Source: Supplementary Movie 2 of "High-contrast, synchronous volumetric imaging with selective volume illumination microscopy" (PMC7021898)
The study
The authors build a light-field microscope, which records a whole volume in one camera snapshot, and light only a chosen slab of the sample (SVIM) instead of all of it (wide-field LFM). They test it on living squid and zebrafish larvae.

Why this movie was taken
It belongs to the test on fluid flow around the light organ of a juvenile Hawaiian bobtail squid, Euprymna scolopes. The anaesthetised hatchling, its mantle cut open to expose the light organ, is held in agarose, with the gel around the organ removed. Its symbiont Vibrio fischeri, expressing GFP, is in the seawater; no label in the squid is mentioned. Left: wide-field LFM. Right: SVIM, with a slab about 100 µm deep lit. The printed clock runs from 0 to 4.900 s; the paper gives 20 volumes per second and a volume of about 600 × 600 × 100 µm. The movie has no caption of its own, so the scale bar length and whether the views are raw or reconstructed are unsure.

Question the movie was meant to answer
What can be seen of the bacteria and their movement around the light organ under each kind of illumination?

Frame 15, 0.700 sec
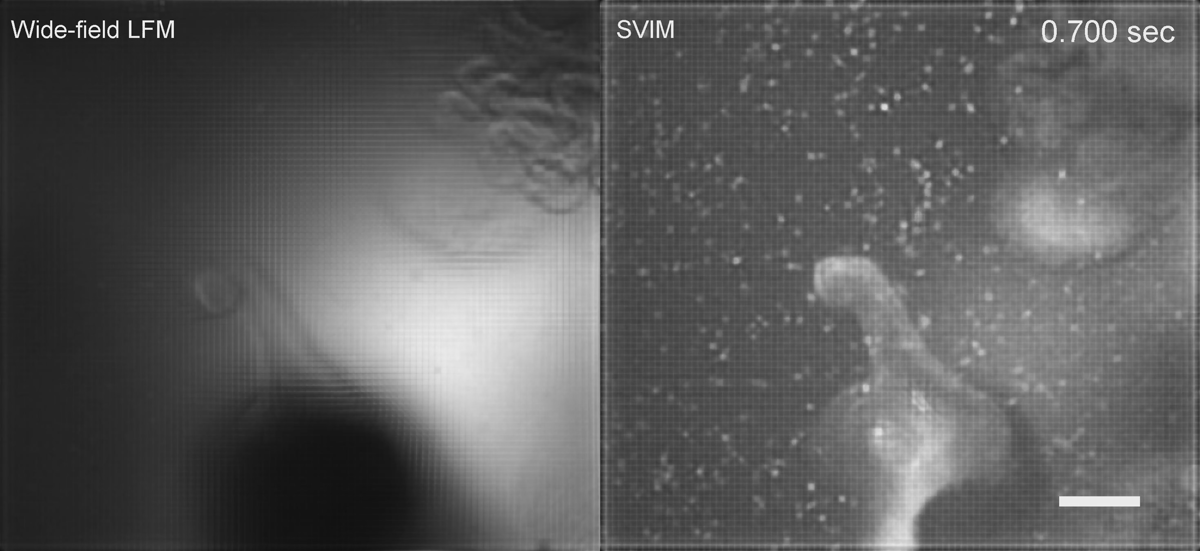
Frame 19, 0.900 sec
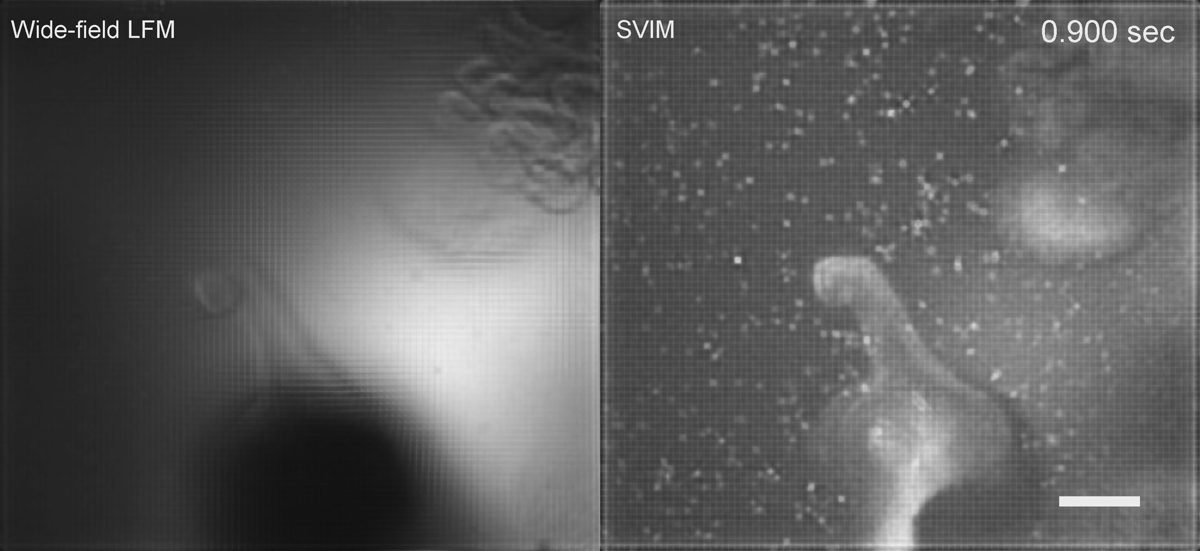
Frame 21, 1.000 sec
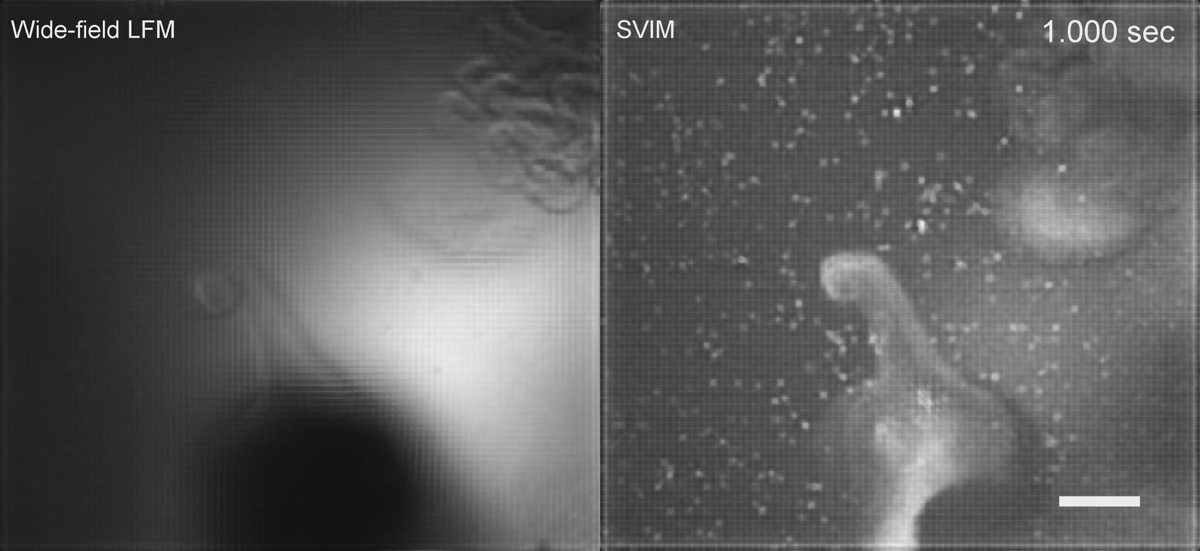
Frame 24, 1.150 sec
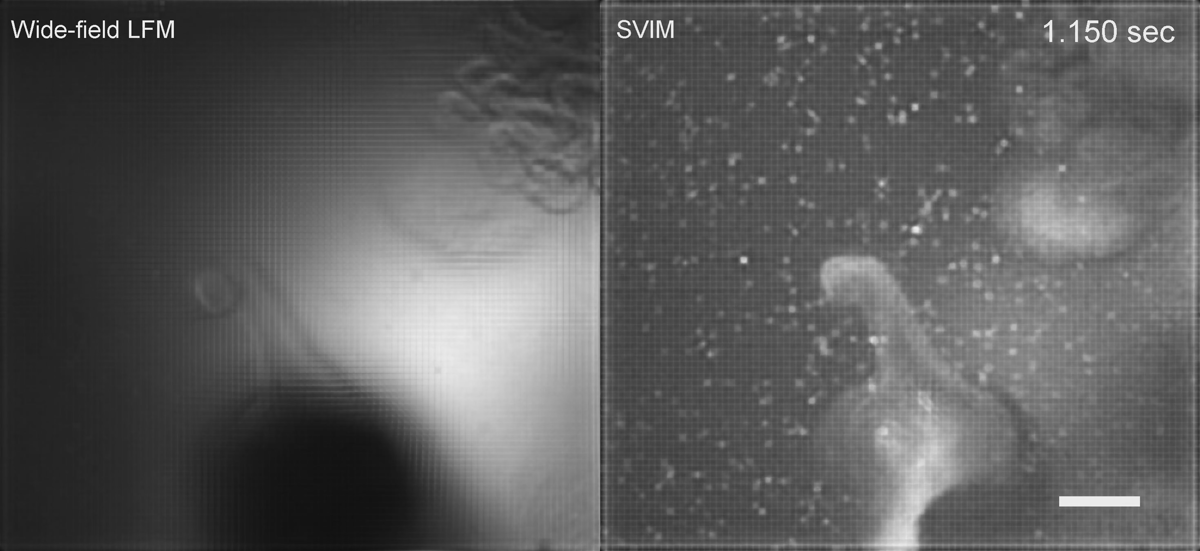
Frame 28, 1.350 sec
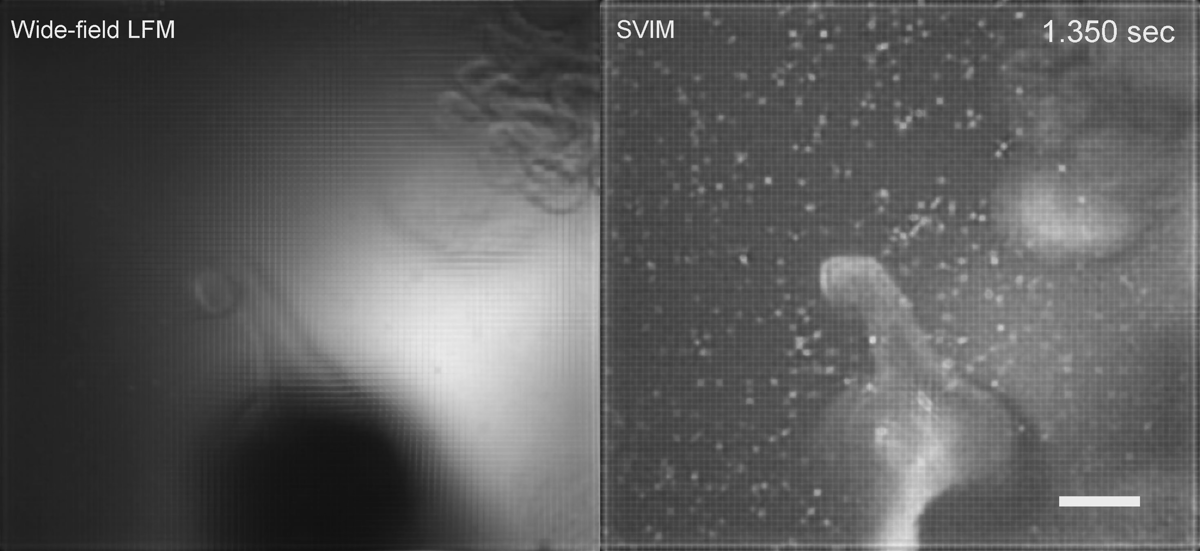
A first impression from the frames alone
Slowing begins during the recoil, when simple dragging by the arm should speed the inflow. The arm first recoils 2-3 µm toward its hollow side, the same direction as the incoming bacteria, yet the inflow already slows by 0.85-0.9 s and again near 3.1-3.15 s. In-plane dragging by the arm predicts the opposite sign. A brief ciliary arrest, an out-of-plane body movement or a pressure pulse that precedes the visible twitch could explain it. A coordinated arrest would mean that the animal can gate bacterial delivery, but no cilia are resolved.

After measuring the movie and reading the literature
Squid twitch slows and deflects bacterial inflow
In one recording of one young squid, in all eight twitches the stream of bacteria toward its light organ slowed and bent sideways for about 0.15 seconds just after a small recoil, a pattern that fits water pushed by a body movement better than cilia stopping, although the cilia could not be seen.

What cannot be tested comes first: cilia, mantle and depth motion are not resolved, so the cause is inferred. Everything below is one recording of one squid with eight jerks.

The first reader saw bacterial inflow slow while the arm recoiled and argued that arm dragging should speed it. In the main recoil step inflow was normal in the first jerk (-3.9 px/frame) and faster in the second (-5.9; quiet about -4.0); it fell to -1.4 one frame later in both. Supplementary Movie 1, the same recording matched frame for frame, has eight jerks. In the recoil frame inflow was above baseline in seven of eight (five beyond 2 SD) and slowed in none; one frame later it was slowed in eight of eight, for three frames. The recoil itself therefore shows the sign that drag predicts.

The reader's wider point partly survives. In five of eight jerks the flow has dropped while the arm's sideways velocity is still slightly toward the hollow side. Upper-right tissue is already moving upward in that frame in eight of eight, so flow does not lead all tissue motion at 50 ms resolution. But visible tissue motion, though it predicts held-out jerks well overall (R2 0.61-0.94), predicts only half of the onset drop (1.6 of 3.1 px/frame) and underpredicts it in eight of eight. Something not visible in the plane contributes.

A ciliary arrest alone should scale the normal flow down. At onset the flow instead bends downward in eight of eight, most strongly far from the arm. Upper-left flow falls in none, flow above the arm is faster in five, and inflow later overshoots in five. A scaled baseline explains 0.22 of the whole-field change at onset. Against my reading: flank speed also falls (seven of eight at onset, eight of eight after), and two frames later a scaled baseline fits the flank about as well as an added uniform flow, 0.77 versus 0.82, and fits the hollow better. Ciliary slowing as an added factor is not excluded.

The best reading is water displaced by a rhythmic body twitch, every 1.94 s with CV 0.10, partly out of view or out of plane, added to ciliary flow. Ethanol and the cut mantle argue against a full ventilation stroke.

The source paper's Fig. 3 and Supplementary Fig. 6 pool tracks over time; no twitch was found in its text by keyword. Gundlach et al. already name appendage movement and respiration as perturbing these streamlines (PMC9632347). What is left as new is the time course in this animal. Beat frequency at several hundred frames per second, with depth-resolved body motion, would decide.

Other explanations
1. Ciliary arrest as sole cause (about 4%). For: inflow toward the arm drops by about 75% and recovers in about 0.15 s; scaled baseline fits well at lag +3. Against: downward deflection 8 of 8, upper-left flow not lowered 0 of 8, faster flow above at onset 5 of 8, overshoot 5 of 8.
2. Ciliary slowing added to the body movement (about 13%). For: half of the onset drop is not predicted by visible tissue motion, 8 of 8. Against: the onset change is not along the baseline flow. Not excluded; beat frequency needed.
3. In-plane dragging by the arm alone (about 3%). For: correct sign at recoil and swing. Against: flow drops in 8 of 8 at lag +1 while arm vx is still negative in 5 of 8; arm vx alone R2 0.56.
4. Imaging artefact (about 2%). Against: Movie 1 and 2 match frame for frame, upper-left flow continues in the same frames, scale bar fixed, present in raw and reconstructed views. Blur within 50 ms frames still limits timing, and Movie 2 is a z-average. One skipped frame at 97->98 (Movie 2) and at the end of Movie 1 lies outside the events.

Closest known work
Nearest: PMC9632347 (Gundlach 2022; opened). It says the streamlines of cilia-driven flow at the squid light organ are perturbed by spontaneous movements of the ciliated appendages and by bulk transport from respiration. Same organ, same kind of cause. Left as new: a time course of the perturbation through single twitches (brief speed-up, then slowing with deflection, then overshoot), in one animal.
PMC7017327 (opened by keyword): review of neural ciliary closures in annelids, mollusc larvae and others; nemerteans show brief arrests coupled with muscle contraction. Same kind as the arrest reading, other animals; no squid arrest in the passages found.
PMC5531833 (abstract only): coordinated arrests in Platynereis larvae. PMC13245902 (abstract only): contraction with ciliary arrest in coral larvae.
Nawroth 2017, cited by PMC9632347, could not be read (an id I tried was not in the collection), so a prior description there is not excluded.

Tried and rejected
Phase-correlation tracking failed for a software reason, replaced by gradient tracking. Loading Movie 1 as float ran out of memory; redone as 8-bit. Windows close beside the arm were noisy (SD about 1 px), so larger regions and 8-jerk averages were used. Single-pair vector maps were unreliable over tissue; tissue was masked in a check. Frame-difference peaks missed some jerks; arm tracking found eight. Positive control for the flow method: the skipped frame at the end of Movie 1 gives about double displacement (a check plot). Possible earlier lead: hollow flow slows before the recoil (frames 15-17; mean lag -1 -1.8 versus -2.75), in the frame of a small outward arm move on average; not treated as flow leading tissue. My first draft said that the flow was redirected, not stopped, and that tissue motion accounts for the slowing; a check showed both were too strong (speed falls, and half of the onset drop is unexplained), so both were narrowed.

